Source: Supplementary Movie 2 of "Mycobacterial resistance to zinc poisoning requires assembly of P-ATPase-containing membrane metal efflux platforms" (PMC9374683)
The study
The authors examine how Mycobacterium tuberculosis copes with excess zinc. They study CtpC, a P-type ATPase metal exporter (an integral membrane protein), and PacL1, a small protein encoded in the same operon, using mutants, biochemistry and imaging. The fast-growing, non-pathogenic relative M. smegmatis serves as a host for the M. tuberculosis proteins.

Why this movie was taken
It is part of the work on where the two proteins sit in living cells. Live M. smegmatis express PacL1 and CtpC tagged with mVenus (yellow) from the zinc-inducible promoter of the operon, in complete 7H9 medium. The main text gives the strain as Δ2, lacking the zinc exporter gene zitA and the bacterium's own pacL1-ctpC homologues; it says PacL1 is also fluorescent, but the movie legend mentions no tag on PacL1. Single panel, wide-field epifluorescence, 13 frames, 500 ms exposure, one frame every 10 s (about 2 min). No clock or scale bar is visible.

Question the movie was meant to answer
How is CtpC distributed in living cells, and does that distribution change over time?

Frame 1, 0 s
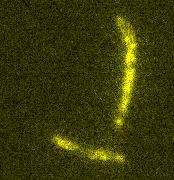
The system is the zinc-export machinery of *M. tuberculosis*, working inside a fast-growing relative. CtpC sits in the plasma membrane and, like other P-type ATPases, should use ATP hydrolysis to drive metal out of the cytoplasm. PacL1, made from the same operon, is its small partner. The host lacks zitA and its own pacL1-ctpC homologues, so these cells probably depend heavily on the introduced pair. mVenus shows where CtpC is, not whether it is pumping. The movie asks whether the exporter spreads evenly through the membrane or gathers in patches, and whether those patches stay put or move over seconds.

The cells have already switched on the zinc-responsive promoter, since two rod-shaped profiles carry signal well above background. The longer, slightly bent one holds about twice as much CtpC in all, roughly 1.5 times as much per unit length, perhaps through cell-to-cell differences in expression, or because it is more than one cell end to end. Its CtpC is dense along the middle and sparser toward the ends, with a separate focus near one tip and a narrow notch near mid-rod that could be a septum or junction. The dimmer rod carries uneven patches with a weak stretch between them, which could be a CtpC-poor zone or the junction between two daughters. The signal is too blurred to trace the membrane outline, and one noisy frame cannot show whether the patches are stable clusters.

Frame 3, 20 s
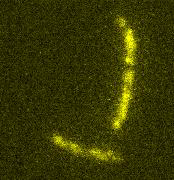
CtpC is rearranging along these cells within seconds, while the rods themselves barely move. In the brighter rod, the near end, next to the dim neighbour, held only a small isolated focus. By 10 s its signal had spread there, and it is now dense almost to the tip, about half again as strong as at the start although the rod as a whole has dimmed slightly. The opposite tip has become partly separated from the rest by a weak stretch. In the dim rod, a focus at the tip closer to the bright rod strengthened at 10 s and has now faded, while the weak zone between its two arms stays close to one site.

Ten seconds is too short for synthesis and mVenus maturation to produce this, so existing CtpC is probably moving laterally in the membrane. Free, independent diffusion should smooth the pattern, so lasting unevenness hints at groups moving together. Patches shifting around the circumference could contribute; a change of focus is less likely, because the rods keep the same apparent width.

The gap in the bright rod opens where the faint notch already lay, perhaps a septum or junction. The dim rod's steady weak zone leaves a junction possible there too.

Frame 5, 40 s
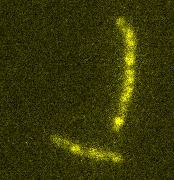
CtpC keeps redistributing along the membrane, now tightening near the near end of the brighter rod. Signal there stayed broad through 30 s, but by 40 s it had condensed into a compact focus just short of the tip, beside a stretch that lost about a third of its signal. The tip region as a whole holds about as much CtpC as at 30 s, so the focus probably formed from CtpC already there, while that from the depleted stretch went elsewhere. Bleaching is too slow to empty one stretch in 10 s. An isolated focus lay near this end at 0 s too, suggesting patches that form, disperse and re-form. Membrane-protein clusters could travel this far in 10 s, but frames this sparse cannot show whether a patch migrated or assembled locally. PacL1 might help hold such patches together, but nothing here tests that.

The mid-rod gap became shallower by 30 s without vanishing and deepened a little at the same place, so a septum remains possible. In the dim rod, the outer end lost signal while an inner focus strengthened. Its weak zone held its position from 20 to 40 s, as a junction would.

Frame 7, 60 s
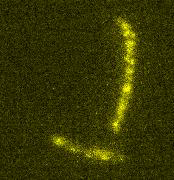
CtpC keeps moving between gathered and dispersed states, and both rods show it redistributing within a stable outline. In the brighter rod, the compact focus near the near end weakened by 50 s as the depleted stretch beside it refilled, probably because clustered CtpC spread back along the membrane. A new dense patch formed around mid-rod at 50 s and remained at the same place, more compact and weaker, at 60 s, so some accumulations outlast one 10 s interval.

In the dim rod, CtpC passed from an inner focus at 40 s, through a spread along that arm at 50 s, to a focus near the outer tip at 60 s. The other arm gathered signal toward its middle and lost it at its tip. Local gains beside losses cannot come from bleaching alone, though movement around the circumference could contribute.

The bright rod's mid-rod gap deepened at 50 s and became shallow at 60 s, always at the same site. Patches on either side come and go while this narrow CtpC-poor site stays, which favours a fixed feature such as a septum or junction. The dim rod's weak zone between its arms also persists, so a junction there remains possible.

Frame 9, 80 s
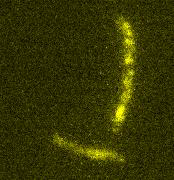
CtpC gathers into its densest patch yet, allowing for the overall fading, and this one holds. By 70 s the pool that had extended to the near end of the bright rod has condensed into an elongated patch just inside the tip, leaving little at the tip itself. This stretch now holds nearly a fifth of the rod's signal, up from about an eighth at 60 s, and the patch is still there, barely displaced, at 80 s. CtpC probably arrived by lateral movement from the adjoining membrane, and its retention for at least 10 s suggests that molecules associate or are held locally, though one interval cannot say which. Other accumulations are shorter-lived: the mid-rod patch from 60 s lies slightly nearer this end at 70 s, then spreads out by 80 s.

In the dim rod, the outer-tip focus disperses while CtpC appears at the opposite tip at 70 s, then collects centrally by 80 s. The weak zone is shallow at 70 s and no longer distinct at 80 s, and the outer arm's share of the signal falls from about two-fifths to a third, so CtpC probably passes between the arms. The bright rod's mid-rod gap deepens again in the same place, keeping a septum likely there.

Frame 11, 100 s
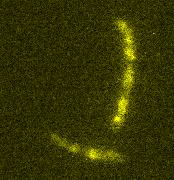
CtpC clusters remain reversible, even the densest one. The patch that held at 70 to 80 s had loosened by 90 s, its CtpC spreading almost evenly from mid-rod to the near tip of the bright cell. By 100 s it had gathered again into an elongated patch and a compact focus nearer the tip, beside a thinned stretch. Retention of that patch therefore lasted between about 10 and 30 s, which favours weak, reversible association over firm anchoring. These could be old clusters regrouping or new ones; the sampling cannot tell.

At the opposite end, a gap isolated the tip at 90 s and had closed by 100 s, so some CtpC-poor zones are transient and need no septum. The mid-rod gap behaves differently: it was shallower at 90 s but still present, and is deep again at 100 s within a small distance of its earlier site. In the dim rod, the central pool gave way to signal in both arms, then to two foci flanking a weak zone near its former position. Recurrence keeps a boundary possible at both sites. The outer arm's share rises and falls again, however, so any boundary in the dim rod probably lets CtpC through.

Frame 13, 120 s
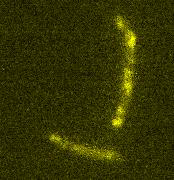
CtpC is still regrouping at the last frame, so its patchiness is a continuing exchange rather than a settling pattern. In the bright rod, the elongated patch near the near end thinned by 110 s as CtpC concentrated at mid-rod and at the bend near the far end. By 120 s the bend patch had grown denser, the mid-rod patch lay slightly nearer the near end, and a compact focus sat at the near tip.

In the dim rod, the paired foci dispersed. CtpC collected at the outer tip beside a new gap in a different place, then spread almost evenly along the cell. In the bright rod, the mid-rod notch was only slight at 110 s and clear again at 120 s. It has returned within a few percent of the rod's length in every frame, and the part on the bent side of it has kept 41 to 45% of the rod's signal while CtpC rearranged more strongly within each part. A septum or junction passing little CtpC fits this, though it is not proof.

Across two minutes, CtpC behaves as a mobile membrane protein in reversible patches. PacL1 could organise them, as a guess: in the related PacL2-CtpG pair, clustering depends on PacL2's membrane segment (PMC13043812). This movie tests neither that nor whether clustering aids zinc export.

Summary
CtpC, a P-type ATPase, is thought to export zinc across the plasma membrane, with PacL1 as its small partner. Here mVenus reports where CtpC sits, not whether it pumps. From 0 s, two rods hold different amounts of CtpC, unevenly spread along each. Within 10 to 20 s the pattern changes while the cells barely move, too fast for new synthesis, so existing CtpC probably travels in the membrane. In the brighter rod, CtpC condenses near the tip next to the dim rod at 40 s, spreads back by 50 s, gathers into an elongated patch at 70 to 80 s, loosens at 90 s, regroups at 100 s, and ends at 120 s concentrated at the bend, mid-rod and near tip. The dim rod shifts between an inner focus (40 s), an outer-tip focus (60 s), paired foci (100 s) and near-even spread (120 s). A narrow mid-rod gap in the bright rod is the exception: it deepens and shallows but stays at one site. Both rods lose about 28% of their signal, probably through bleaching, but local gains show redistribution too.

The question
CtpC is distributed in uneven patches along the cell, and those patches change within 10 s. On average a pattern is almost forgotten by the next frame; the 70 to 80 s patch is a clear exception. The fluctuations are several times larger than expected from noise, and steady rod width argues against focus change. The movie therefore answers the question, but only partly. Two rods, blurred wide-field images and 10 s gaps cannot separate patches that travel from patches that dissolve and re-form, and movement around the circumference could contribute. In the paper's companion movie, another membrane protein, Rv1488, also shifts, but varies about half as much along the cell; those cells are brighter and partly saturated, so the comparison is rough. If PacL1 carries a tag of overlapping colour, the signal mixes both proteins.

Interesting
The bright rod's mid-rod gap recurs at one site in all 13 frames. The signal on its bent side stays at 41 to 45% of the total while each part rearranges more strongly. It could be a septum or the junction of two cells; confidence is moderate for a fixed feature, low for a barrier. The dim rod also has a recurrent weak zone, but its outer arm's share swings between about 33 and 51%, so CtpC probably crosses there. A membrane dye would reveal a septum, and bleaching one side would show whether CtpC crosses.

CtpC gathers several times near the bright rod's near tip (40, 70 to 80, 100, 120 s). Mycobacteria have a subpolar membrane domain where they grow (PMC10127668), but averaged over the movie this end is no richer in CtpC than the rest of the rod, so a polar preference has little support here. Co-imaging a domain marker would test it.

Both rods rearrange despite different CtpC levels, so patching may not require high expression. Confidence is high for the redistribution, low for its cause. Titrate zinc and track patches faster, with fixed cells as a noise control; then compare energy-depleted cells and an ATPase-dead CtpC. Simply removing PacL1 would mislead, because it stabilises CtpC (PMC13043812); a PacL1 altered in the membrane segment would test clustering more directly.

